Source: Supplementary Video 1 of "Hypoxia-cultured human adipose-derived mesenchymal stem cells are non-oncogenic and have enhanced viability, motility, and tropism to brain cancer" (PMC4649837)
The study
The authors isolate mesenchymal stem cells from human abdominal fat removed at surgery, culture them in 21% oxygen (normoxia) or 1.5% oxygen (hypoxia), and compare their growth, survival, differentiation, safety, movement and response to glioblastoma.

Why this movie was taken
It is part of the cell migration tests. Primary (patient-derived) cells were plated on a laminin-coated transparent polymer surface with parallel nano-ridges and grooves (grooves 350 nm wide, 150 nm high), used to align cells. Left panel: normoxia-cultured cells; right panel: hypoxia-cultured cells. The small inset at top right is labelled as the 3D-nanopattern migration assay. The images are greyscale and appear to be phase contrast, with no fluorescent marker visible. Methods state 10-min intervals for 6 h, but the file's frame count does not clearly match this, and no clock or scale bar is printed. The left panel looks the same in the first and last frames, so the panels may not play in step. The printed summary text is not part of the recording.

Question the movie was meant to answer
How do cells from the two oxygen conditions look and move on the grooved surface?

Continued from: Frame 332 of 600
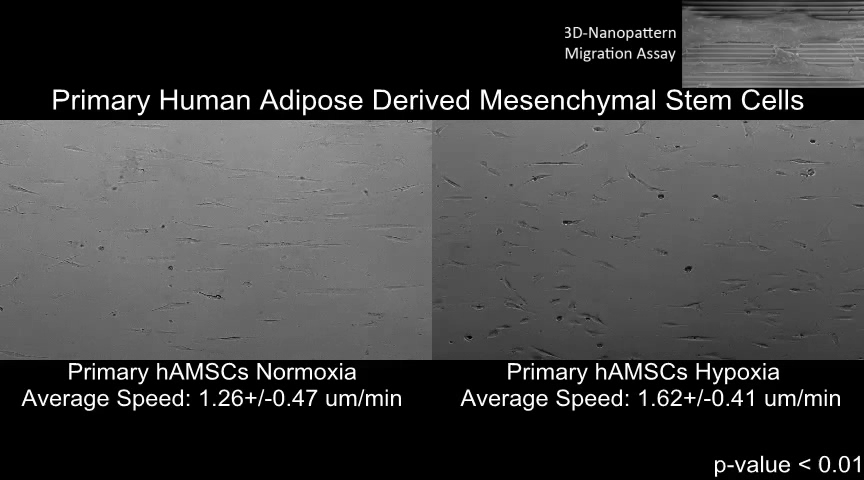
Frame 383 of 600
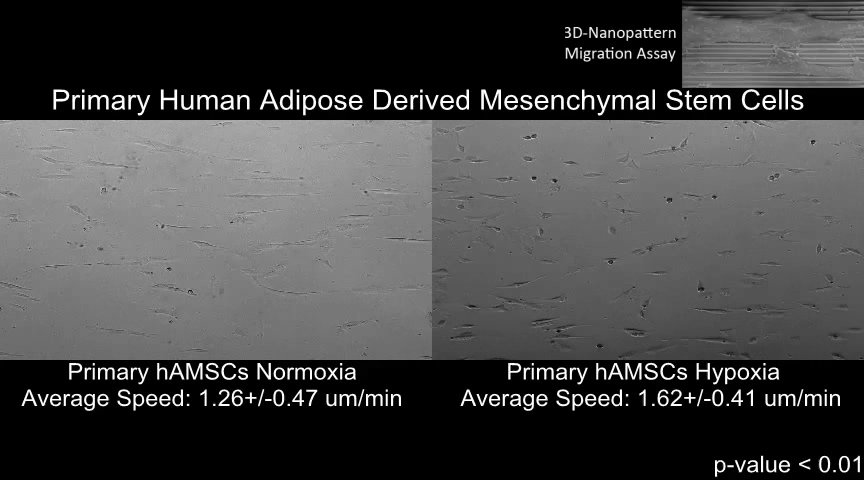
The cells again rebuild and reposition themselves in the same sequence, so this fourth pass strengthens timing and identity but adds no new events. Under hypoxia, the upper-right branched cell rounds and divides obliquely, and the upper-left spindle divides nearly along the grooves. The first cell was branched and the second already aligned before rounding, so the daughters' axis may follow the mother's earlier shape, as retraction fibres allow in other cultured cells [PMC7614879]. Below the granular normoxia cell, one cell arches, rounds and gives way to spread material, probably mitosis without separated daughters. The crossed normoxia pair slides apart, leaving one long spindle along the ridges.

The dark bodies now separate better. Three in the normoxia mid-field keep their places throughout while spindles come and go beside them; one later seems capped by a spindle that simply lies against it. These are probably debris or surface marks, unlike the granular cell's body, which moves left with it.

Under hypoxia, the large mid-field body shifts obliquely, more across the groove axis than along it, while at least one other body stays put. That weakens my suggestion of shared drift along the grooves; local tugging by cells or weak, uneven attachment fits better. The lower cells again lengthen and align.

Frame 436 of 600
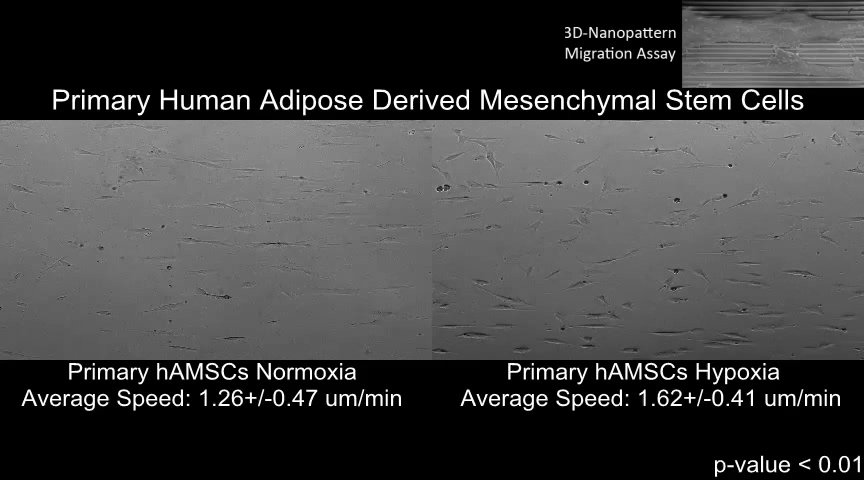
The normoxia cells finish the same run along the ridges and then restart, while the hypoxia cells are still in their late state, so the two end views should not be compared as equal times.

Before the restart, two normoxia encounters go differently. The cell above the granular one contracts behind its dark body and moves steadily left, then stalls where it meets a small fixed dark body with another thin cell just beyond. In other fibroblast-like cells, contact can halt protrusion at the front; a physical obstacle or firmer rear adhesions would also fit. The granular cell also meets a neighbour: a small oblique cell comes against its front, the granular cell bunches up, and the small cell then appears behind it while the granular cell extends on into a long spindle. Contact alone therefore does not stop these cells.

Under hypoxia, the daughters of the two earlier divisions re-spread and part. The upper-left pair does so in line with the grooves, forming tandem spindles; the upper-right pair does so obliquely. The lower cells again end long and aligned, branched cells remain at the upper left, and a rounded cell at the left edge has split into two round bodies. No new replicates are added.

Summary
Human fat-derived mesenchymal stem cells crawl on laminin by building adhesions at the front, contracting and releasing the rear. In other cells, aligned surfaces confine adhesions and actin [PMC5394287], which would explain the shared axis here. The movie shows one recording of 36 images, each held three frames, replayed. Normoxia restarts at frames 110, 218, 326, 434 and 542; hypoxia at 110, then 221, 329, 437 and 545, one image behind. Each pass is about 6 h if images are 10 minutes apart.

From frame 1, normoxia cells are mostly long, aligned spindles, while hypoxia cells are shorter and more oblique. By frame 109, one granular normoxia cell has bunched, travelled two to three body lengths along the axis with a dark body on it, and straightened. Over the pass, the lower hypoxia cells lengthen and align, but branched cells persist above. Three hypoxia cells divide into two visible daughters, near frames 51, 57 and 108. One normoxia cell rounds for about an hour (frames 24 to 43), cleaves briefly and flattens, without separate daughters. Round bodies are mixed: some are dividing cells, others stay round throughout or never move.

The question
The movie answers partly. It shows appearance well: at frame 1, about nine in ten elongated normoxia cells lie within 20 degrees of the axis, against about two in three under hypoxia. By frame 109 hypoxia has risen to about four in five, mainly through the lower cells. It shows movement in both conditions: the granular cell's travel is clear from frames 1 and 109, and hypoxia cells shift and reshape from frame 5.

It does not show which population is faster. Matching cell outlines from image to image gave similar average steps in both panels, though this simple measure includes debris and loses fast or reshaping cells. The printed speeds favour hypoxia (1.62 versus 1.26 µm/min), but they are the authors' measurements, and I cannot confirm them from one field per condition, without a scale bar or clock. Replays add no replicates.

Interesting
1. Looser early alignment under hypoxia, then partial gain. The paper's companion movie of commercial cells also shows looser alignment under hypoxia, so this is probably not chance in one field. Low oxygen may alter adhesion or actin; bone marrow mesenchymal cells grown in low oxygen activate RhoA more strongly [PMC3706803]. Plating time or cell density could also explain it. The difference is fairly certain; its cause is not. Test: match plating times, score orientation blind across donors, and image paxillin and actin with and without HIF inhibition.

2. Division axis may follow the mother's posture. One hypoxia spindle lying along the grooves divided in line, and its daughters re-spread as tandem spindles (frames 48 to 75); a branched cell divided obliquely, and its daughters spread obliquely (frames 42 to 66). In other cells, retraction fibres carry such a memory [PMC7614879]. The divisions are certain; the link rests on two cells. Test: image labelled histone and membrane, comparing division axes on flat and grooved laminin.

3. One travelling normoxia cell stalls at a small fixed body with another cell just beyond (after about frame 93), while the granular cell bunches on meeting a neighbour and then continues. Contact may slow protrusion without always stopping it; obstruction or firmer adhesion would also fit. Confidence is low, from two encounters. Test: track many encounters and compare cells with fixed beads.

